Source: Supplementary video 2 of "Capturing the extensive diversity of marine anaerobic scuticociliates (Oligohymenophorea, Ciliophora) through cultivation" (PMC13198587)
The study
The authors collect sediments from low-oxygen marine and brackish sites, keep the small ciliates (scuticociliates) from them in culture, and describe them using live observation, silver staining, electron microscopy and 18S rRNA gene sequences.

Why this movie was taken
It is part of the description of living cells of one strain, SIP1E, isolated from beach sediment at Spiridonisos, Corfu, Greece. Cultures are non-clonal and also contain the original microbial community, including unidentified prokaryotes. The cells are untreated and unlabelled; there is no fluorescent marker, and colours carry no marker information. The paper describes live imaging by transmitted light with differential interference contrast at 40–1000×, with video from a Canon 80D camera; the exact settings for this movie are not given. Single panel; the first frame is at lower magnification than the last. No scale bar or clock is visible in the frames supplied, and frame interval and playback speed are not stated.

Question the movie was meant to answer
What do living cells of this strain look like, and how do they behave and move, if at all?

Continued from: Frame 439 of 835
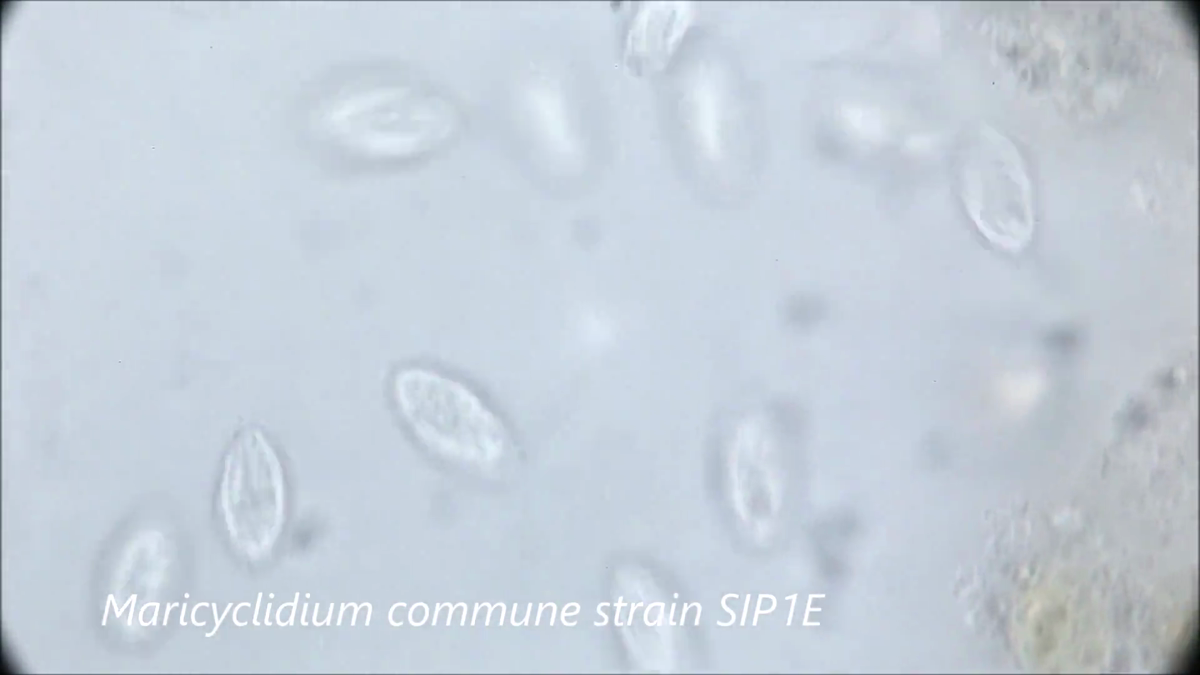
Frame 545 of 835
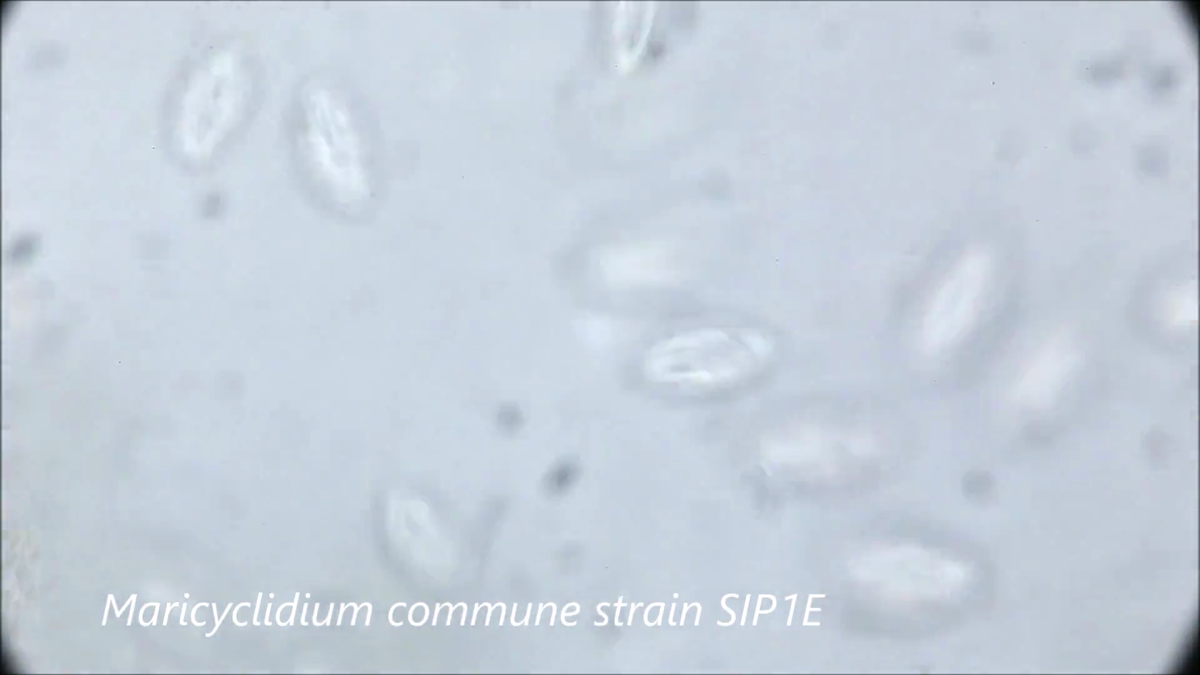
*Maricyclidium* cells keep both habits as the stage moves past the mat and back into open fluid: some swim on, others stay parked relative to the mat. In the fluid below the mat tip, one cell keeps its place and heading beside the mat for at least twenty frames while the view slides by several body lengths, so it truly rests and is not merely carried along the image. A second, closer to the mat, stops later and holds for about ten frames, and another near the far mat face pauses similarly. Around them, other cells change place by far more than the stage movement explains.

The mat's fringe now resolves into many tiny grains and short, curved rod- or thread-like pieces, strengthening the reading that it is rich in prokaryotes. Loose ones would suit a filter feeder, but no cell visibly grazes. Later, cells gather loosely at several depths in fluid with little mat nearby, so they are not tied to it; suspended bacteria could feed them there.

Some cells look long and slender, others short and compact, which probably reflects rotation and tilt while swimming. Ciliary beat remains unresolved.

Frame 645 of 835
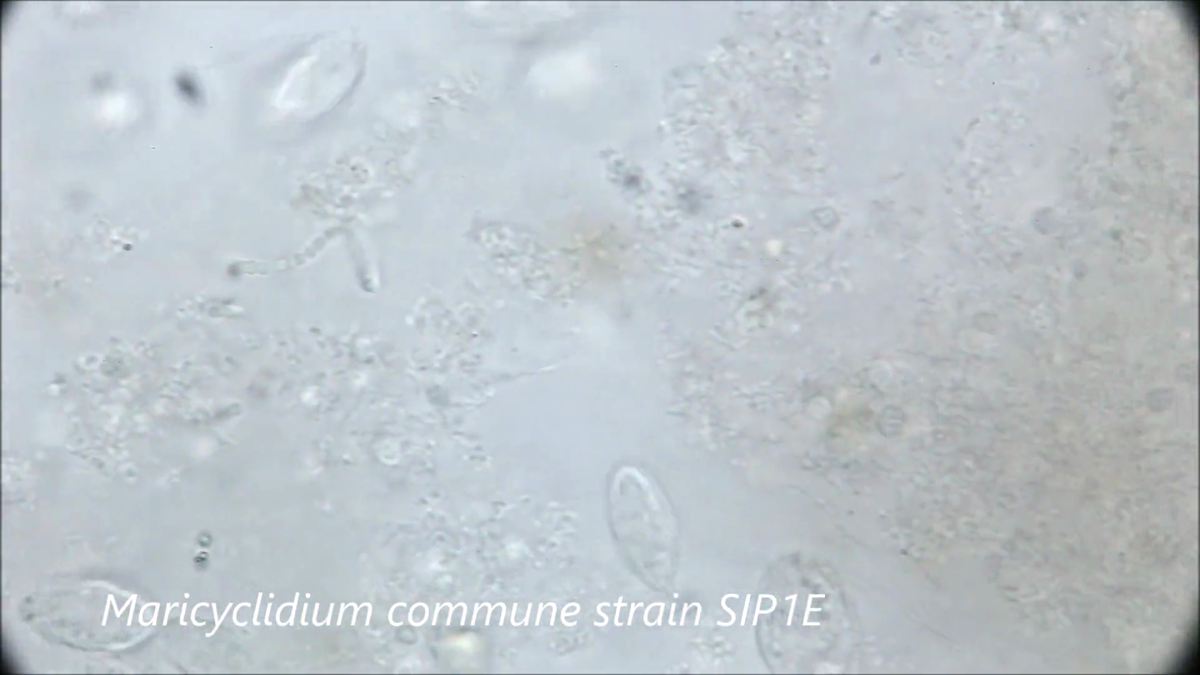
Two *Maricyclidium* cells keep station in a clearing between mat lobes late in this interval, moving mainly as the surrounding grains and a forked rod do when the stage moves. One sits still; the other already swings slowly as it holds its place. Earlier, another sharp cell slips to the edge of the loose mat and stays near a fixed dark speck for about a dozen frames, turning as it does. Station-keeping thus occurs at the mat as well as in open fluid. They may be filtering bacteria at the mat edge, or the lobes may hem them in. Most other cells change place or heading from view to view as the stage travels to the mat.

The cells in the clearing lie near the mat's focal plane and show thin, sharp outlines with fine granules. This suggests that the thick halos and brilliant interiors of open-water cells were partly optical. A pale curved line inside one end could be the edge of the mouth region, but no oral membrane is resolved.

The mat contains grains, short rods and a few larger rods and rounded bodies, fitting a mixed microbial community. Its dense interior shows few ciliates, though it could conceal some.

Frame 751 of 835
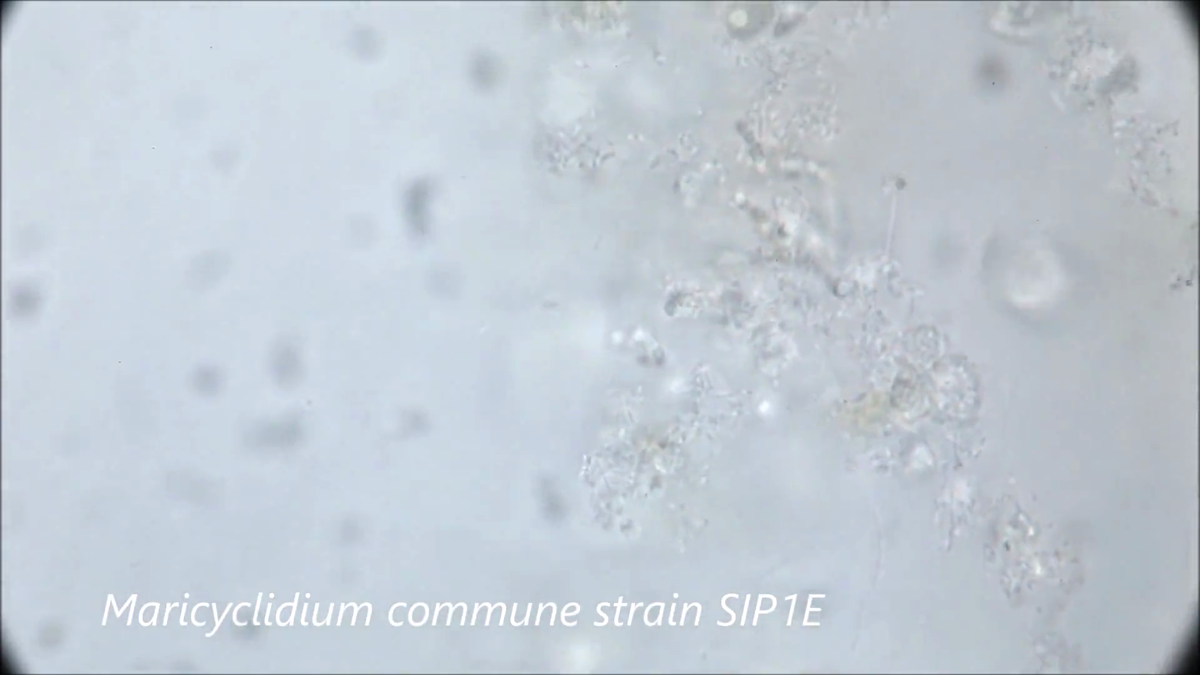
*Maricyclidium* cells can turn while holding station. Of the two cells in the clearing, one swings stepwise from nearly upright to crosswise and back over about thirty frames, shifting only about half a body length relative to the forked rod; the other stays put without turning until the stage moves away. The turn passes through every intermediate angle, so this is one cell and not a replacement. A small asymmetry in ciliary beating could pivot it, perhaps exposing its mouth to fresh water.

In the open fluid reached next, cells gather at several depths and rearrange faster than the stage motion explains. The final area holds a sparse mat of grains, rounded bodies and a thin filament. About four cells first park beside it and in the fluid for roughly ten frames, then within another ten nearly all leave and others only pass through, so the emptier view at the end is a moment in the turnover and says nothing lasting about the mat's attraction. Departure so close together could reflect a shared disturbance or chance. Beside the mat, a parked upright oval tilts, lies crosswise, blurs and ends as a round profile nearby, consistent with one cell turning end-on, although it shifts enough that replacement remains possible.

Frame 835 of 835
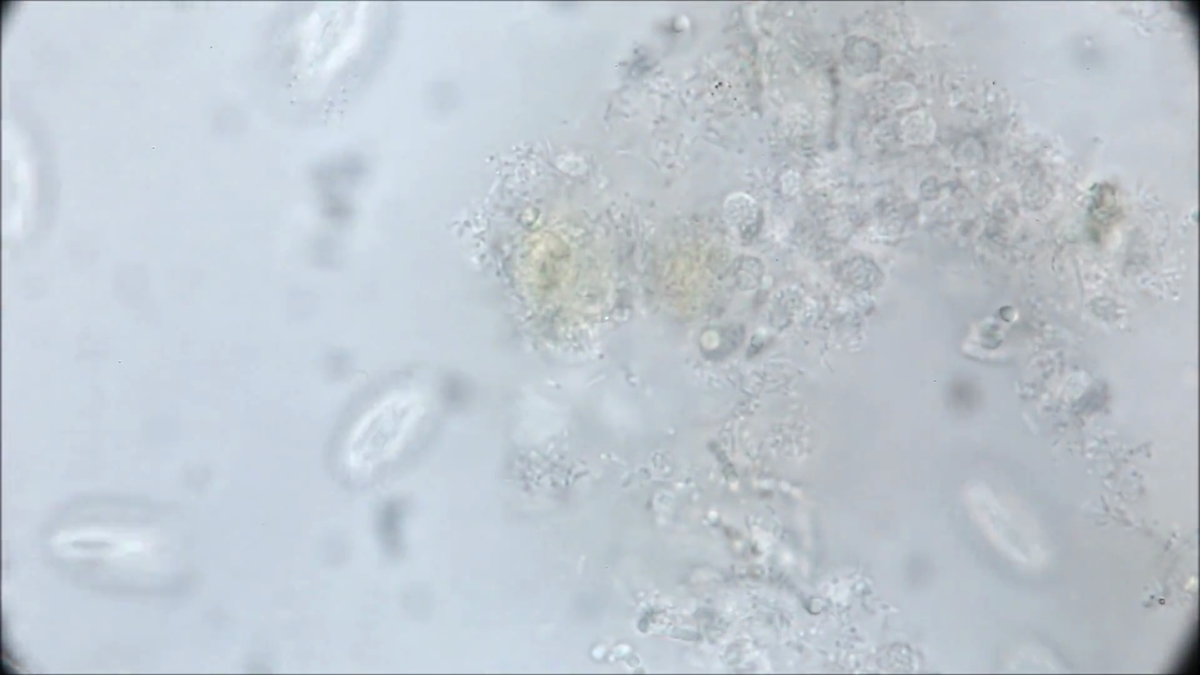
*Maricyclidium* cells both visit and rest in the fluid beside this mat. Once the stage stops, the mat and out-of-focus specks stay fixed while the number of cells along the mat's open side rises and falls within a few frames, from one or two to about five and back, then to a second brief crowd. Most of this traffic is passing swimmers, some probably crossing the focal plane.

Among them, individuals park. One stays beside a cluster of specks for about twelve frames with small changes of tilt; as it leaves, another has settled farther along, holding to the end; a third stops near the mat's lower lobe for the last ten frames and slowly rotates in place. A bay on the other side also gains and loses single cells, one of which holds its place beside the mat while the view is still moving. Stops of different lengths are thus interleaved with traffic, as in open fluid.

The mat's rounded granular bodies and pigmented patches do not visibly change. They could be cysts, other microbes, dead cells or algal detritus. No ciliate visibly enters the dense interior, which fits foraging on loose bacteria at its margins, though uptake was never resolved.

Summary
*Maricyclidium* cells alternate between resting and relocating, so the population reshuffles continuously around stationary microbial mats. In frames 1–171, individuals turned over along a mat margin that stayed crowded, while two cells held still in a clearing. At higher magnification (173–331), bristle-fringed cells rested in open fluid, some for thirty frames or more, beside fast streaks that are probably swimmers. Most left singly, though one loose group of five emptied within about four frames (193–197). A plump swimmer stopped abruptly and stayed, while a similar neighbour paused only briefly (321–331). Under the closest view (333–835), the same mix continued: several cells parked for about ten to forty frames while others passed. One turned in place from upright to crosswise and back (about 645–679). Cell numbers beside the last mat rose and fell quickly around a few parked cells (735–835).

In related scuticociliates, body cilia drive swimming and stiffen at rest, while the oral membrane filters bacteria. The paper's movie of another *Maricyclidium* lineage (MOESM6) supports this: cells sit still for long stretches with cilia held out straight and a sail-like oral membrane spread. That machinery probably explains this stop-and-go life, but neither ciliary beat nor feeding was resolved in this strain, and the anaerobic metabolism was not visible.

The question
The movie answers it partly. Form is fairly clear: living cells are small ovals, slender to plump, with narrowed ends, granular interiors probably including food vacuoles, and lengthwise lines consistent with cortical ridges (frames 173, 331 and 439). Hair-like fringes are probably cilia (173–189 and 331). Behaviour is also clear in outline: cells move, and many rest for variable periods between relocations at every magnification, sometimes turning while they hold station. Absolute speed, full swimming path, ciliary beat, oral structures, nucleus and contractile vacuole cannot be established, because there is no scale or clock, swimmers blur, and the closest views are out of focus for most cells.

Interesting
1. Five neighbouring resters left almost together (193–197), two of a trio left in the same step (187–189), and several cells parked near one mat left within about ten frames (741–751). A passing swimmer's wake might trigger escape. Confidence is low: swimmers often crossed resters without effect, and departures in the 173–209 view did not cluster clearly beyond chance. High-speed tracking with controlled water pulses would test it.

2. Resting cells can turn in place (645–679; also 343–347 and 825–835). Unequal ciliary beating, or thrust from the oral membrane while body cilia are still, could pivot them and renew the water at the mouth. Confidence is high for the turn, low for the cause. High-speed imaging of cilia with tracer beads would separate these.

3. One mat margin stayed crowded while individuals changed (1–171), yet cells were also plentiful and often parked in open fluid. Cells may slow or turn more often near bacteria or low-oxygen water, without attaching. Confidence is moderate for the turnover, low for the cause. Oxygen microsensors and tracking around live, killed and inert mats would separate attraction from obstruction.

